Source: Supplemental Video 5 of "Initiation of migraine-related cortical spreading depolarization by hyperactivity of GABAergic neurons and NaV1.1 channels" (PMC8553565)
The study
The authors use acute mouse brain slices, in vivo recordings and a computational model to test how GABAergic neurons and the sodium channel NaV1.1 relate to cortical spreading depression (CSD), a slowly moving wave of depolarization linked to migraine aura.

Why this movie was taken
It tests direct optogenetic activation of GABAergic neurons. The coronal slice comes from a VGAT-ChR2 mouse (4 to 6 weeks old), which expresses channelrhodopsin-2 (H134R) selectively in GABAergic neurons. It contains neocortex, hippocampus, dorsal striatum and thalamus; the frames carry no region labels. Blue light (470 nm) covers a whole hemisphere, an area larger than the field; it has been filtered out of the images. Left: transmitted-light image. Right: same field processed to highlight changes in intrinsic optical signal (no fluorescent marker); it starts black. The legend mentions one pipette, a local field potential electrode; two pipettes are visible, and the second is not explained. Clock in min:sec, 00:00 to 01:07, frames about 1 s apart. No scale bar is visible in the frames checked.

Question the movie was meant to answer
Does activating GABAergic neurons with light change the intrinsic optical signal of the slice, and if so when, where and how does it evolve?

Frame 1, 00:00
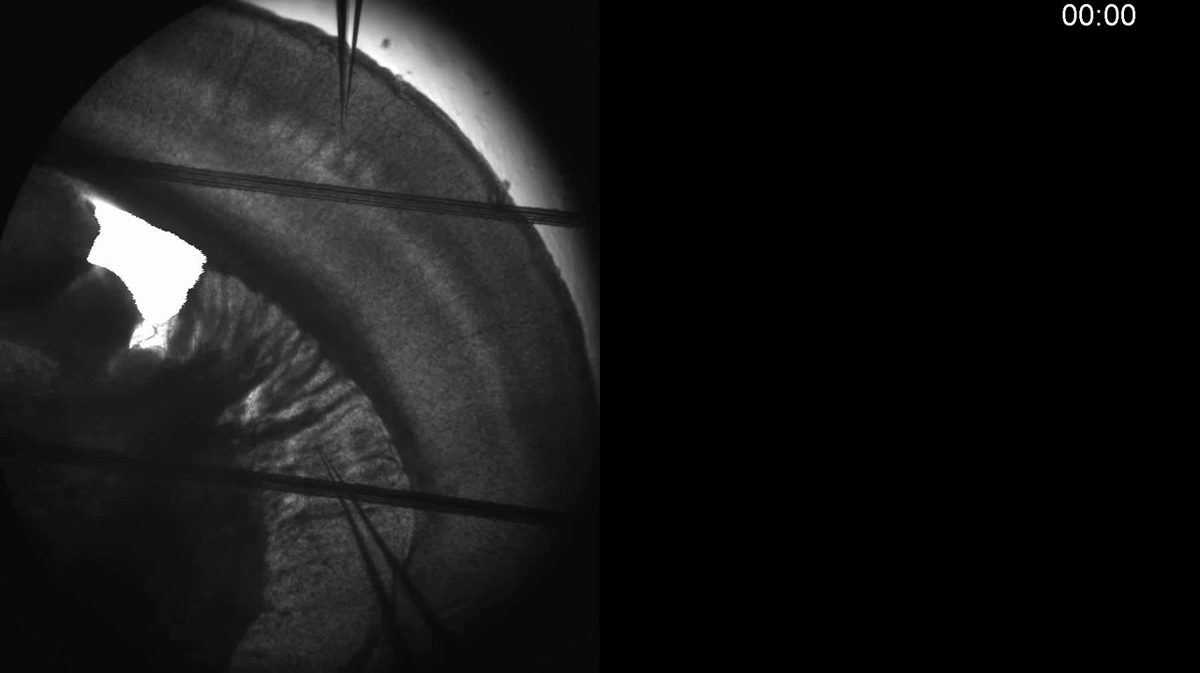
The slice starts unlit and at rest: no 470 nm label is shown, and the processed panel is black, probably because this frame is its own reference, so it cannot yet report any change. In the transmitted-light view, neocortex curves beneath the pial edge, with a paler middle band that breaks into a row of patches below the cortical pipette, probably layer 4 barrels. Dense myelinated axons of the callosal/external capsule white matter block light and form the dark band beneath cortex. Deeper still lies dorsal striatum, streaked by fibre bundles, next to the open lateral ventricle; the grey matter deep to it is too opaque to read. One pipette tip sits in upper-to-middle cortex and the other in striatum; which one records the field potential is not stated.

In cortex, GABAergic interneurons are a minority that normally restrains glutamatergic pyramidal cells, whereas in striatum GABAergic projection neurons make up most of the population. Here, blue light will open channelrhodopsin-2, a cation channel, and depolarize GABAergic neurons directly. Their firing should release GABA, but it also loads the extracellular space with potassium. The experiment therefore asks whether inhibition keeps the network quiet, or whether intense interneuron firing raises potassium enough to ignite spreading depolarization. In other slice work, that collapse of ion gradients swells cells and alters light transmission, giving an intrinsic signal. Striatum and cortex, with such different GABAergic content, could respond differently.

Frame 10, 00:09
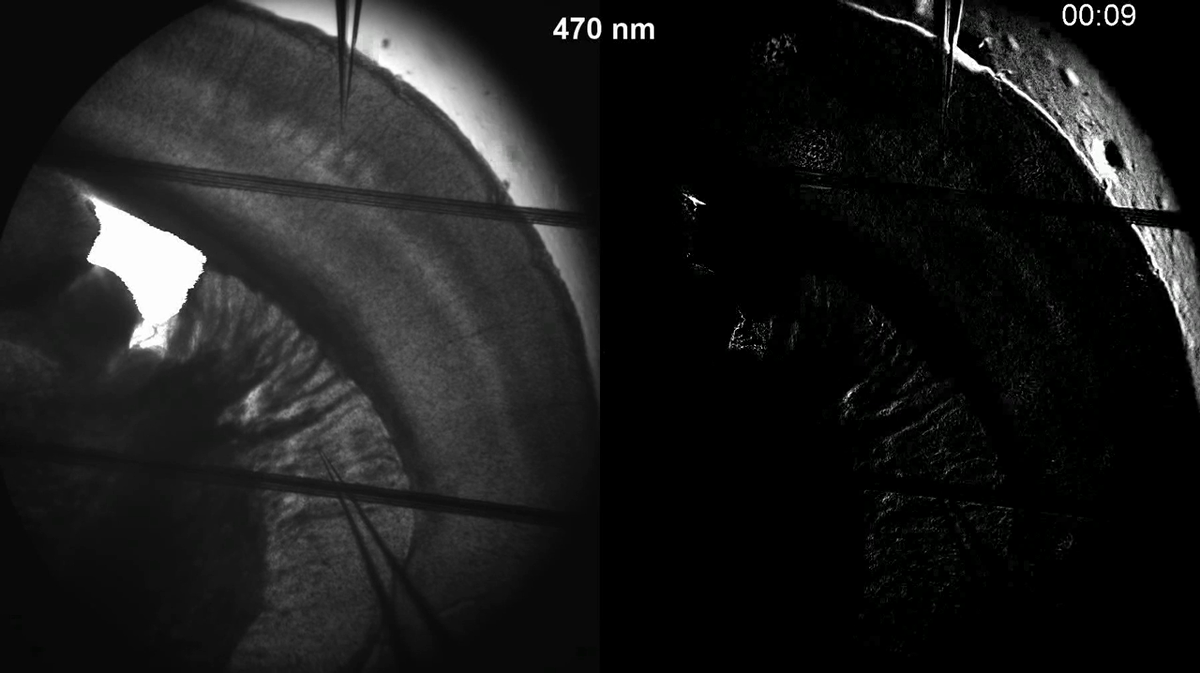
The GABAergic neurons have now been driven by light for roughly 3 to 4 seconds, yet neither cortex nor striatum shows a spreading response. The 470 nm label is absent at 00:05 and present at 00:06. Faint speckle in middle cortex and along the striatal fibre bundles was already there before the label. A brief brightening of the whole tissue at 00:04 also preceded it and vanished, as a small slice shift would produce, and the glow beyond the pia is in the bath.

Channelrhodopsin-2 opens within milliseconds, so interneurons and striatal projection neurons are probably already firing, though no voltage trace is shown to confirm it. In paired recordings from the same kind of slice, GABAergic neurons fired from the start of the light, while pyramidal cells stayed silent until the last few seconds before spreading depolarization (PMC8345895). The quiet tissue fits that lead-in: any potassium released is probably still being cleared by astrocytes and Na/K pumps, and has not reached the threshold for regenerative depolarization. Released GABA may also be holding pyramidal cells back. The frames cannot separate these two explanations.

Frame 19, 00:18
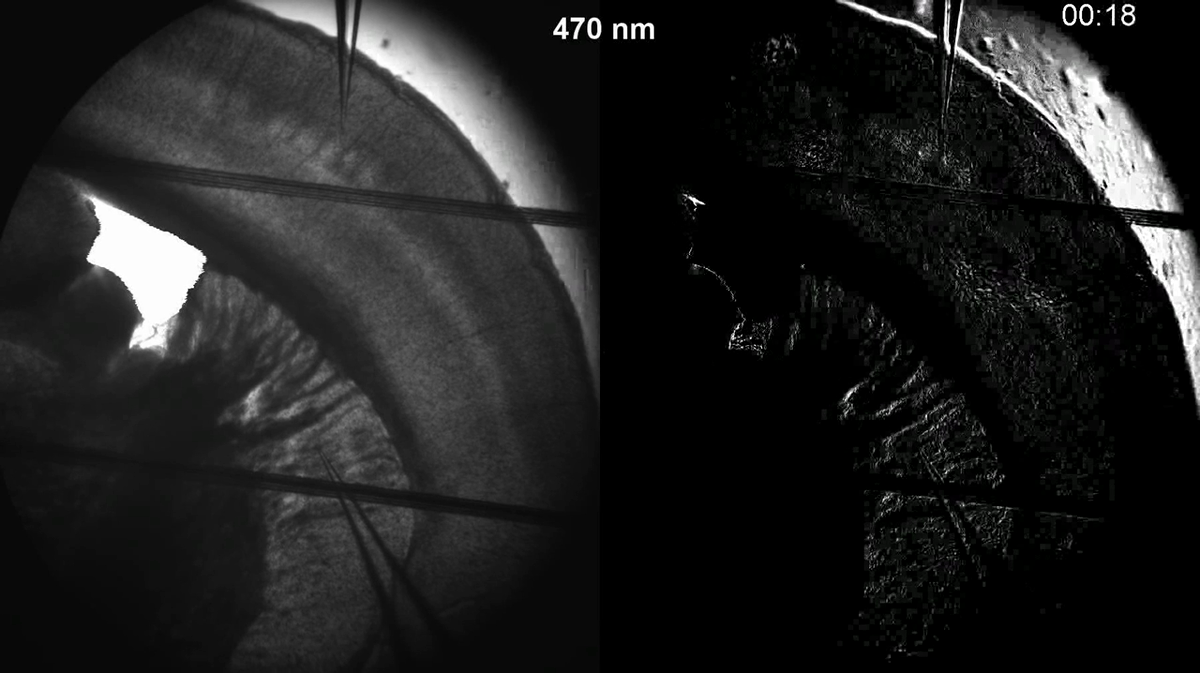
Twelve to thirteen seconds into illumination, no spreading depolarization is established, but the middle-layer cortex beside and below the cortical pipette is becoming the place to watch. There the intrinsic signal rises from about 00:12 and by 00:18 stands out as a faint row of spots over the pale, barrel-like patches that are probably layer 4. Elsewhere, cortex brightens only slightly and diffusely, with no advancing front. Striatum brightens at a comparable slow pace, and so does the bath, which has no cells, so much of this general rise is probably drift; astrocytes swelling as they take up potassium could add to it.

The spots by the pipette gain signal two to three times faster than most neighbouring cortex, but so far they rise roughly in step with it. They could mark tissue where interneuron firing is bringing potassium closest to the ignition threshold, or simply tissue whose texture shows the drift more strongly; only a break from the common pace would tell these apart. A brighter, streaky patch in deep-to-middle cortex farther laterally is present only in this frame, like one near the pia at 00:12, and is probably not a tissue response.

Striatum shows no wave, so abundant GABAergic neurons alone have not triggered one there so far.

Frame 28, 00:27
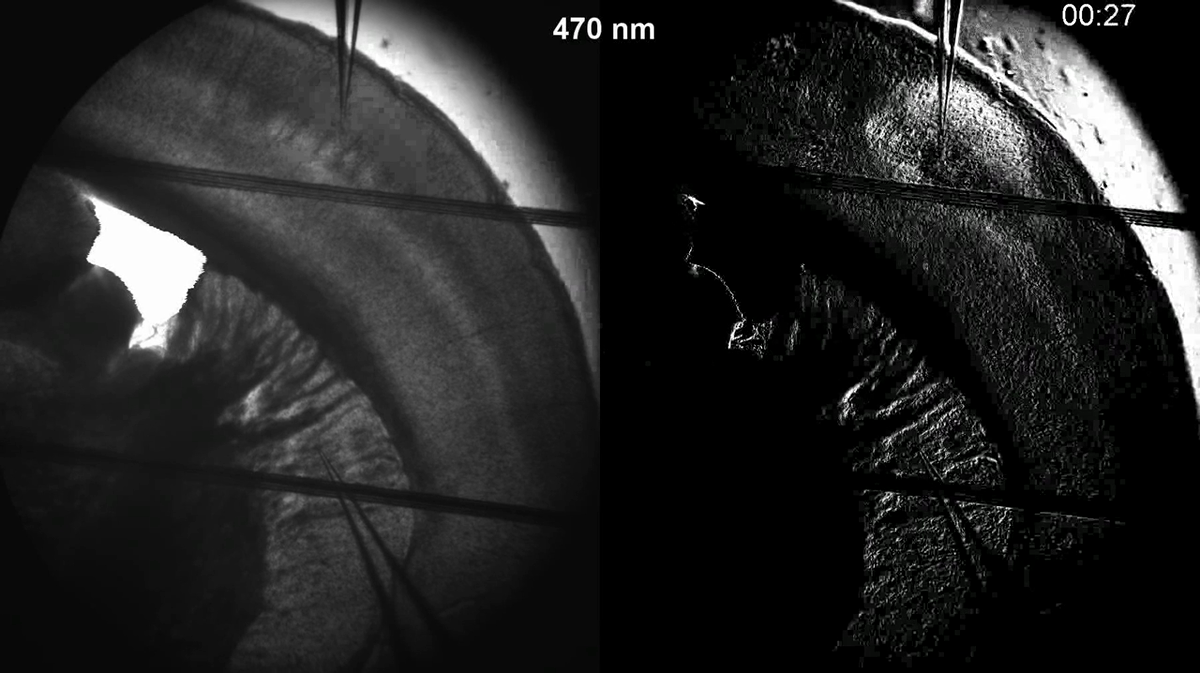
Cortex has now ignited what looks like a spreading depolarization, about 15 seconds into illumination. The middle-layer spots beside and below the cortical pipette tip break away from the slow general brightening between 00:20 and 00:21, then merge and widen quickly. The signal reaches the upper layers at about 00:25, nearing the pia by 00:27 as a bright rim around a dimmer core; the deepest layers are not yet invaded.

Because light covers the whole hemisphere, this single focus implies a locally lower threshold. It starts over pale, barrel-like patches that are probably layer 4. In oxygen- and glucose-deprived rat slices, depolarization also starts in layer 4 barrels, perhaps because of their high cell density and metabolic demand (PMC5736969). Tissue disturbed by the pipette is an alternative. Interneuron firing has probably raised potassium beyond clearance there, recruiting pyramidal cells; potassium and glutamate would then depolarize neighbours. The rim fits swelling that lets more light through. The core could reflect later scattering from dendritic beading. It is unlikely to be specific to blue light, because a potassium puff elsewhere in the study also leaves a dim core behind a bright rim.

Striatum still shows no wave, and the remaining cortex brightens only diffusely.

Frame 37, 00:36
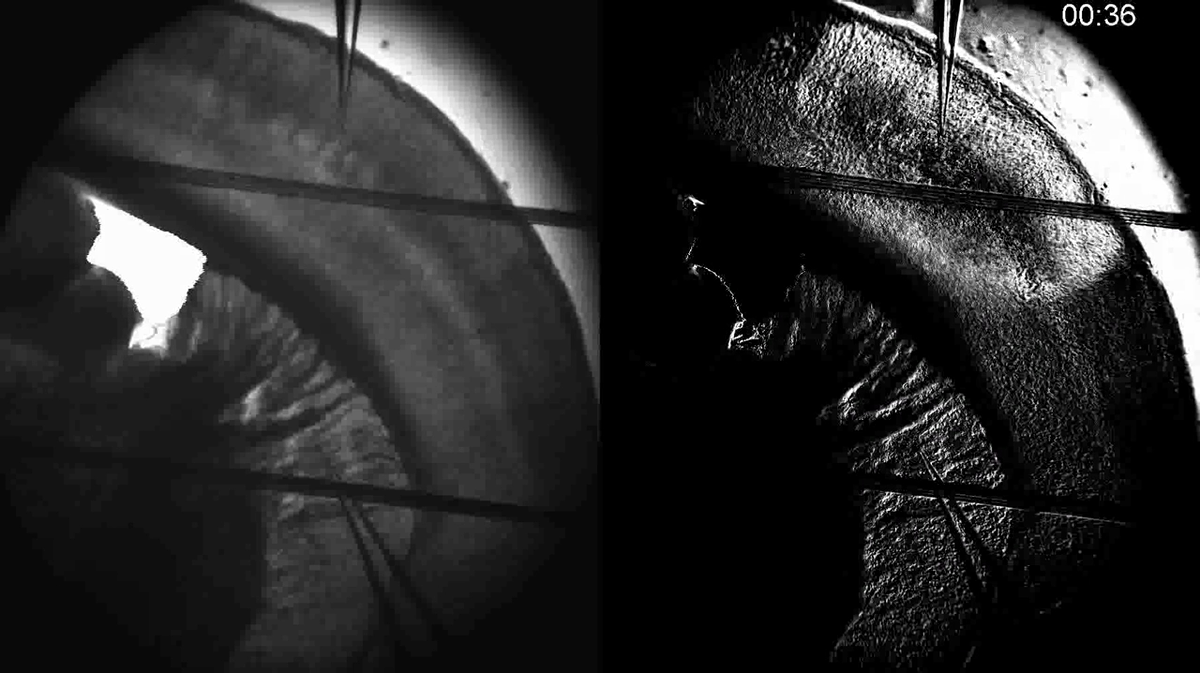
The depolarization now travels as a self-sustaining wave through cortex, and it no longer needs the light. The 470 nm label disappears between 00:28 and 00:29, yet the front keeps advancing. Channelrhodopsin closes within tens of milliseconds, so GABAergic neurons probably supplied only the trigger. Potassium and glutamate released by depolarizing neurons, pyramidal cells included, would now recruit the next tissue.

The wave spreads both ways from the pipette region and also downward. In the upper layers both edges are sharp by 00:36, the medial one nearly as steep as the lateral, with quiet cortex just ahead; in deep layers the edges are more diffuse. The deepest layers below the ignition site are invaded only around 00:33 to 00:36, some 12 seconds after the middle layers, so the front already runs ahead in upper cortex. Taking cortex as about 1 mm thick, the lateral front moves at roughly 3 to 4 mm/min in upper layers, the order expected of spreading depression, which travels at 2.1 to 2.4 mm/min in comparable slices (PMC12136302). This persistence and march support the earlier tentative identification, without a voltage trace.

The dim zone widens behind the bright rim, consistent with a second optical phase following initial swelling. The wave has not crossed the white matter, and striatum still shows none.

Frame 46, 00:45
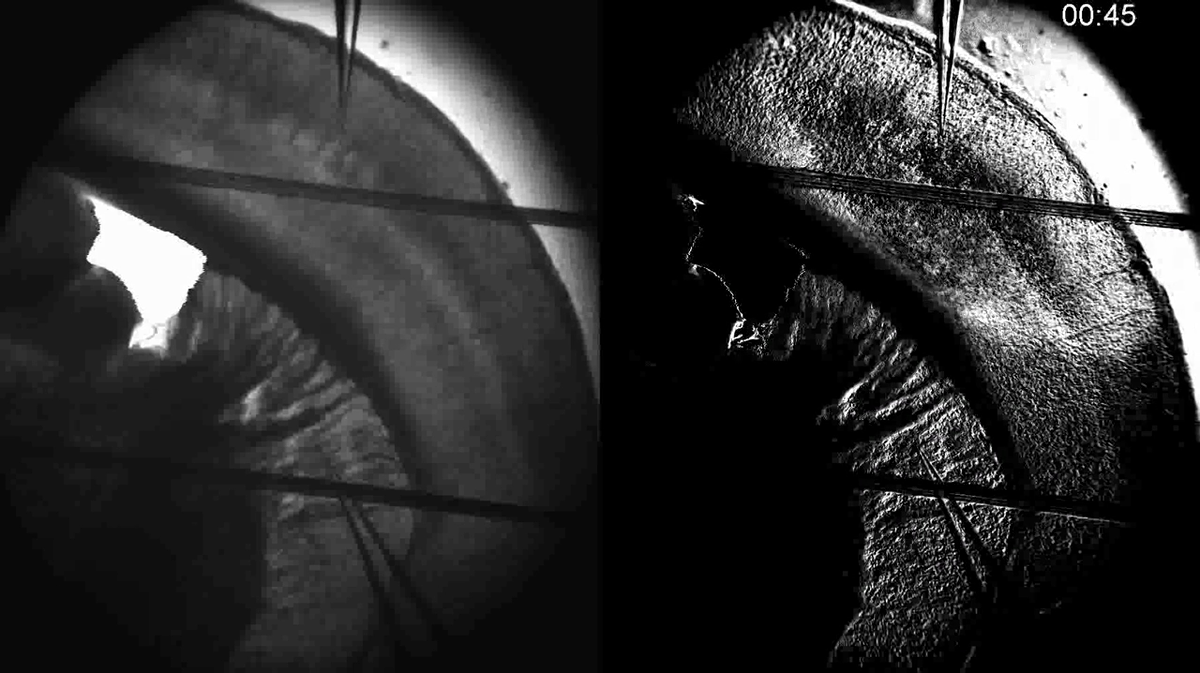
The spreading depolarization keeps advancing on its own in both directions, about 16 seconds after the light label disappeared. Laterally its front still spans the cortical layers and has moved roughly two-fifths of a cortical thickness in upper layers in 9 seconds, and about a third in deep layers, so speed is near 2 to 3 mm/min on the same 1 mm assumption. That continued march supports a regenerative wave: each newly depolarized strip probably releases enough potassium and glutamate to ignite the next. Medially, the upper-layer edge travels at a similar rate until it reaches the limit of the visible field at about 00:42 to 00:45, and the deep-layer band follows behind it. The wave is therefore roughly symmetrical along the cortex, as expected of a process carried by local tissue.

Behind the lateral front, deep cortex beside the white matter brightened to a peak at about 00:40 and is now dimming quickly, while superficial cortex stays bright. Layers therefore differ in their optical sequence, perhaps through dendritic density or beading; dimming alone does not show repolarization. Fine lines emerging in the lateral upper cortex may be vessels or tissue displaced by swelling.

The striatum shows no wave, and none crosses the white matter.

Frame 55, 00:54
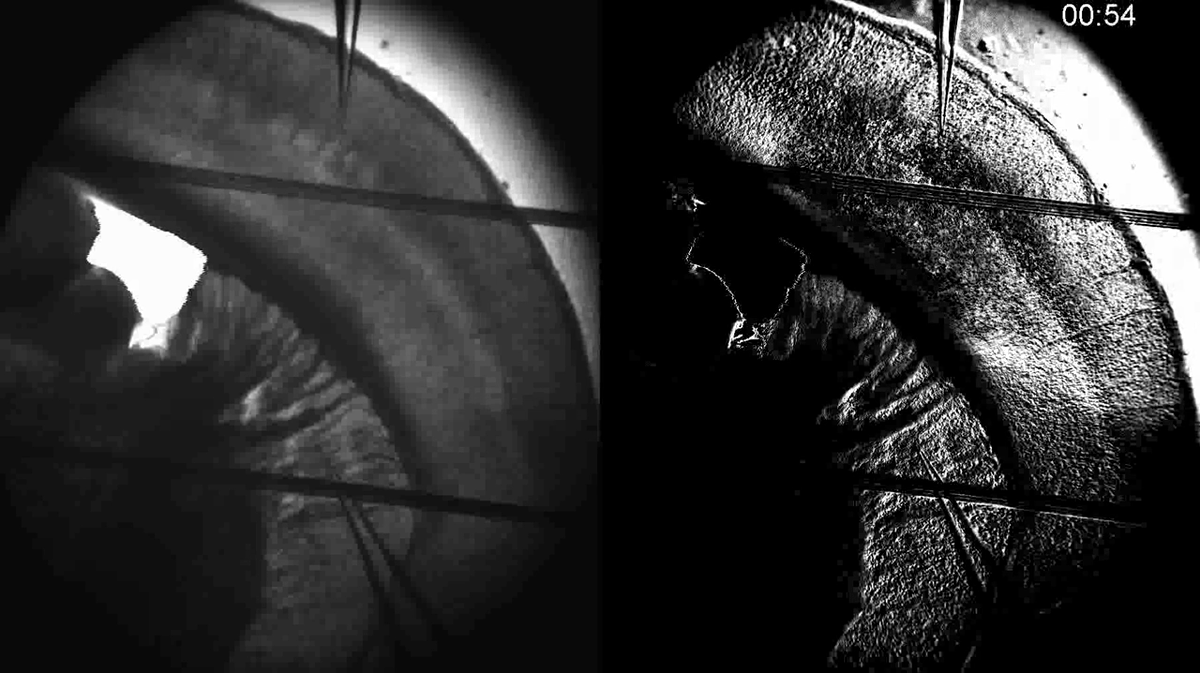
The depolarization is still invading fresh lateral cortex, about 25 seconds after the light label disappeared, so the cortical network is sustaining it. Its superficial edge advances roughly a quarter to a third of a cortical thickness in 9 seconds, near 2 mm/min on the same assumption. The bright deep-layer zone moves less, so the front tilts, with upper layers ahead. Cortex curves here, giving the outer layers a longer path; layer differences in neuronal density or potassium clearance could also contribute.

Behind the front, the dim zone lengthens along the white matter, and a dim stripe persists between brighter layers. Tissue is therefore passing through a layer-dependent optical sequence, probably swelling followed by greater scattering from beaded dendrites, though neither is resolved. Medially, deep cortex brightens nearer the field limit while tissue behind it dims, consistent with continued outward travel.

The fine lines run inward from the pia and persist, favouring penetrating vessels or swelling-shifted tissue over noise. Striatum shows no wave.

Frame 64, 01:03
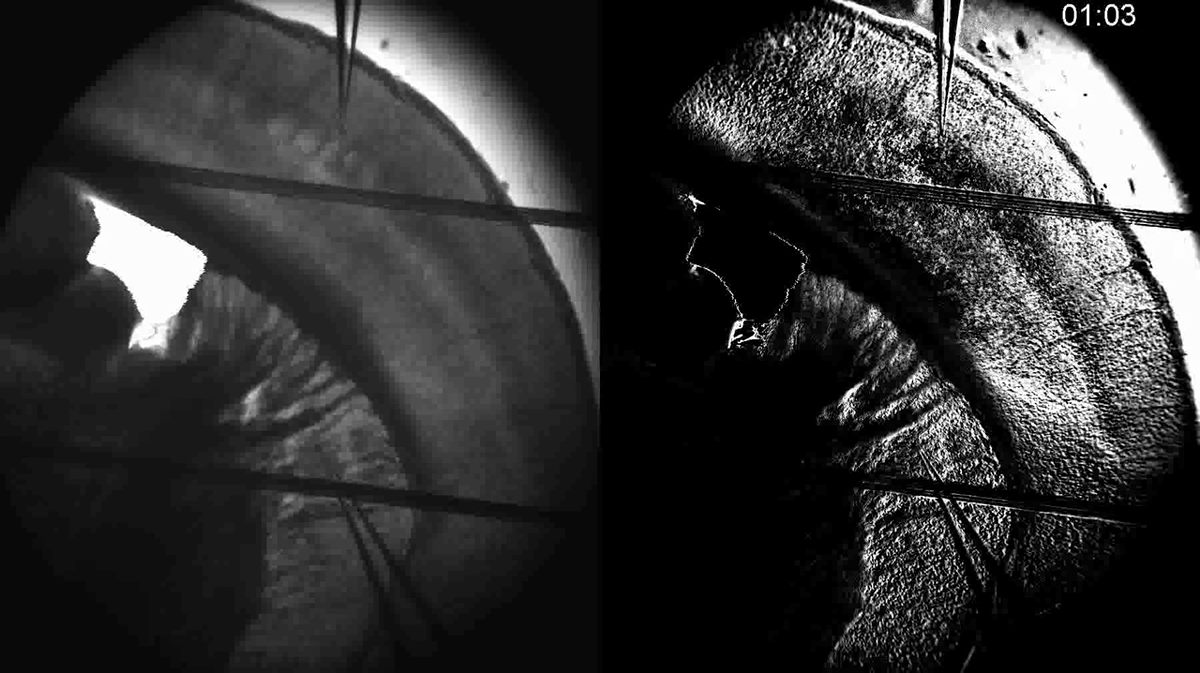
The spreading depolarization is still recruiting lateral cortex about 34 seconds after the light label disappeared, though it may be slowing. Its superficial edge gains roughly a fifth to a third of a cortical thickness in 9 seconds, somewhat under 2 mm/min on the same assumption, and less than in the intervals before; the formerly dark outer cortex ahead of it has brightened. The edge now nears the poorly lit field limit, so both its position and the slowing are uncertain. A genuine slowdown is plausible, because waves started in healthy slices can halt after covering only part of the cortex (PMC8094470).

The brightest deep-layer zone also shifts laterally but softens, while tissue it has left dims and the dim mid-cortical stripe lengthens behind it. Each strip is therefore repeating the earlier optical sequence, probably swelling and then increased scattering as pumps and astrocytes begin restoring ions; recovery itself cannot be read from this signal.

Medially, the deep-layer band moves closer to the field limit and fades, as expected if that front is passing out of view. Cortex around the ignition site has not visibly fired a second wave, and striatum still shows none.

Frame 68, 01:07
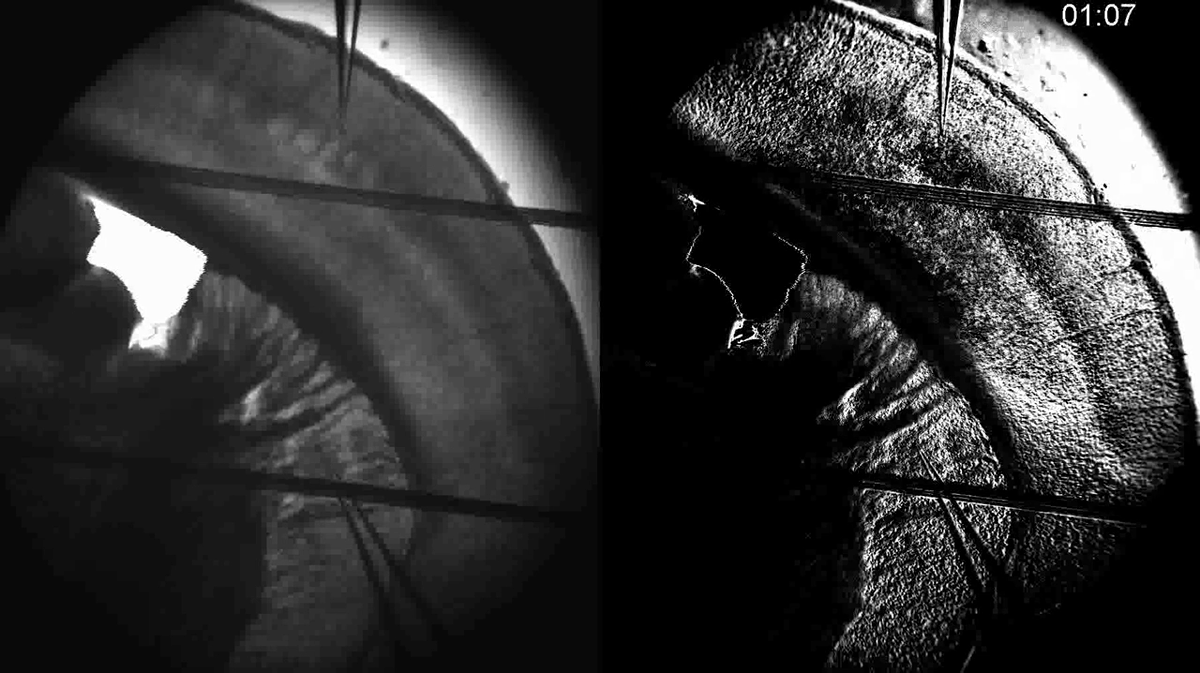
The cortical wave is probably still creeping laterally, but these last four seconds bring little visible change. At just under 2 mm/min it should gain only about an eighth of a cortical thickness. The superficial edge does seem slightly farther along, though it lies in the poorly lit margin. Behind it, layers have parted company nearly 40 seconds after the light label disappeared. Superficial cortex stays well above baseline, whereas the deepest strip beside the white matter and the dim stripe along the upper edge of the pale middle band, the level where the wave ignited, are back close to their starting level. Returning swelling or added scattering from beaded dendrites could each bring light transmission back to that level, so this does not show that ion gradients have recovered.

Striatum ends with only diffuse, grainy brightening and no wave. That rise is gradual and shows no step when the light label goes off, so it is more likely drift than a response. Rich GABAergic content was therefore insufficient to ignite striatum here. Elsewhere in the study a potassium puff does launch a visible wave through striatum, so striatal tissue can sustain and show one; the missing step is probably ignition. This record is also too short to exclude a later striatal event.

In this slice, driving GABAergic neurons was followed by focal cortical ignition and a wave that outlasted the light. Potassium loading is the likely link, but it was not measured, and the movie shows no unlit or ChR2-negative control.

